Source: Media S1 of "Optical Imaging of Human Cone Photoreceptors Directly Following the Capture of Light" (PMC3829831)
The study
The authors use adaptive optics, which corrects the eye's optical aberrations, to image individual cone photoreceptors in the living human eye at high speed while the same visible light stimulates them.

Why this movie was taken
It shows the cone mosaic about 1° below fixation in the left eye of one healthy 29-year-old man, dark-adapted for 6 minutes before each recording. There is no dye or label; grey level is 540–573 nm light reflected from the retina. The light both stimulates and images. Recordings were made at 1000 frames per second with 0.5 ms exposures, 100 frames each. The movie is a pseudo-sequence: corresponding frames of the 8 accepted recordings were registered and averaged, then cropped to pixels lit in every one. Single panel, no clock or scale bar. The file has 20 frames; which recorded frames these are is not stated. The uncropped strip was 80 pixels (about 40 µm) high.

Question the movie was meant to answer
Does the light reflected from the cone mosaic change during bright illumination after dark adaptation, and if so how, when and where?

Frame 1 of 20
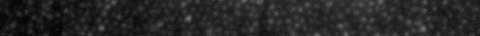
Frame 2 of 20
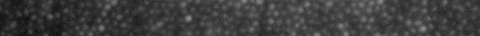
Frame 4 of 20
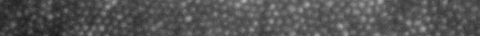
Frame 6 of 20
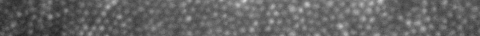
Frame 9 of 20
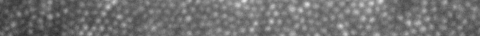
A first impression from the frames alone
The cones that are brightest after dark adaptation gain least and sink into the mosaic. Seen: three well-separated cones dominate frame 1. All three keep brightening, but ordinary neighbours catch up, and by about frame 9 many cones, mostly in the right half, outshine them. In the right end, a cone to the left of the bright one overtakes it. Established: S cones absorb 540-573 nm light very weakly, so they should look bright among dark-adapted L and M cones and lose that advantage as the others bleach. Inference: these are candidate S cones, picked out by one brief flash without a separate classification. Cones with little pigment, or with a strong reflection that bypasses the pigment, would look the same.

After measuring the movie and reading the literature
Three bright cones hardly bleach in green light
In a dark-adapted human retina lit with green light, the three cones that start out brightest gain no contrast of their own while typical cones roughly double theirs, as would be expected of blue-sensitive (S) cones, although their type was not tested.

What could not be tested comes first: the type of these cones was never measured independently, the eight recordings cannot be separated, and there is no second movie.

Most dark-adapted cones look dim in green light because their pigment absorbs it; as it bleaches they brighten. Three cones here differ. They are the brightest three of 189 detected spots in frame 1, yet by frame 9 rank 20th, 22nd and 65th. The first reader saw this correctly, with one correction: the three do not really keep brightening. Their grey level rises by 66-72, no more than the gaps beside them (76-78), while nearby cones gain about 100. With background removed, typical amplitude doubles from 23 to 49, while theirs go from 94 to 87, 79 to 75 and 73 to 58.

Among the 90 cones with the strongest late signal, exactly these three fail to out-gain their gaps. Frame noise is about 2 levels and starting amplitude correlates weakly and positively with gain in other cones, so regression to the mean fails as an explanation. The result holds over twelve fit settings, though one further cone at 0.85-0.91 comes close. Among all 181 spots the picture is less clean: 13 fail to out-gain their gaps, ten of them dim or diffuse.

Zero gain at 540-573 nm is what S cones should show, and a later study types S cones this way at 543 nm, finding about 5-6%. Three of 181 is fewer, and one of the three loses 20% of its contrast, which zero absorption does not predict. Low-pigment L/M cones or interference remain possible. I give about 70% to at least two being S cones. The paper's text, five figures and table do not identify them, so this is a new case of a known kind.

One consequence does not depend on cone type. The paper uses image skewness to argue that bleaching dominates for 3 ms, after which waveguiding improves. In the movie the early fall of 0.161 shrinks to 0.046 without these three cones; no random triple of 500, and no triple of 286 drawn from the next-brightest cones, does this. The later rise remains, so improved waveguiding is not refuted; its sharp onset is weaker evidence. Against this, skewness here does not match the published plot and changes with crop and grey scale: at gamma 1.4 over half the fall survives, and at 0.7 there is none to explain. Settings closest to the published curve do support the point. The original recordings are needed to settle it.

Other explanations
1. L/M cones with very little pigment (about 0.15). For: low-pigment L/M cones are known to be mistaken for S, and one bright cone at (183,4) is intermediate (0.88). Against: gain is zero, not merely low.
2. L/M cones with a reflection that bypasses pigment, or interference cancelling the rise (about 0.1). For: C falls, and the paper reports reversals. Against: averaging 8 recordings over two days should dilute changing phases. Not separable here.
3. Regression to the mean or frame 1 noise (below 0.02). Frame noise is 2.3 levels; the three are also in the top 4 for local contrast in frames 2 and 3; among other cones starting amplitude correlates weakly and positively with gain (rho 0.20); A-C lie 3.0-4.0 SD below the trend. Two other spots also lie more than 3 SD below.
4. Saturation or display compression (below 0.02). Neighbours end brighter than A-C.
5. Reflector in front of the mosaic (about 0.03). A-C are cone-sized with good late-frame correspondence; A was inspected closely and is round, while (159,24) is a streak.

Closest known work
Nearest: PMC4684380 (2015; passages opened). Same: cones imaged at 543 nm from the dark-adapted state, those with negligible change classed as S by a two-Gaussian fit. Differs: AOSLO at 30 Hz, lower dose, repeated bleach cycles, other subjects. It also describes earlier fundus-camera typing (Roorda & Williams; Hofer et al.), which I did not open. What is left as new: candidates in this particular recording, and their effect on its skewness curve.
PMC3829831 (source, opened): same data, no S-cone reading.
Bedggood & Metha 2012 IOVS (cited, not opened): same group's slower study; contents on S cones unknown to me.
PMC4488269 (abstract only): cone reflectance at 840 nm under red bleaching.

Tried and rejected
Raw frame 1/frame 20 ratios and absolute optical density: black level unknown. With an assumed offset matching the paper's mean density, A-C have the three lowest densities, but 0.146-0.173 rather than zero, as surrounding light is included.
A two-group split of all 181 spots: the mixture gave a broad minor component (mean 0.62, weight 0.23), not an S-like cluster.
Extending the S label to the other ten non-gaining spots: not accepted, as they are dim or diffuse.
Masking three other low-gain spots instead of A-C: the skewness fall stays at 0.158, so low gain alone is not enough; the spots must also be bright in frame 1.
One sensitivity script ended in an indexing error and was rerun.
Rejecting the paper's waveguiding claim outright: not justified, as the late rise survives masking.

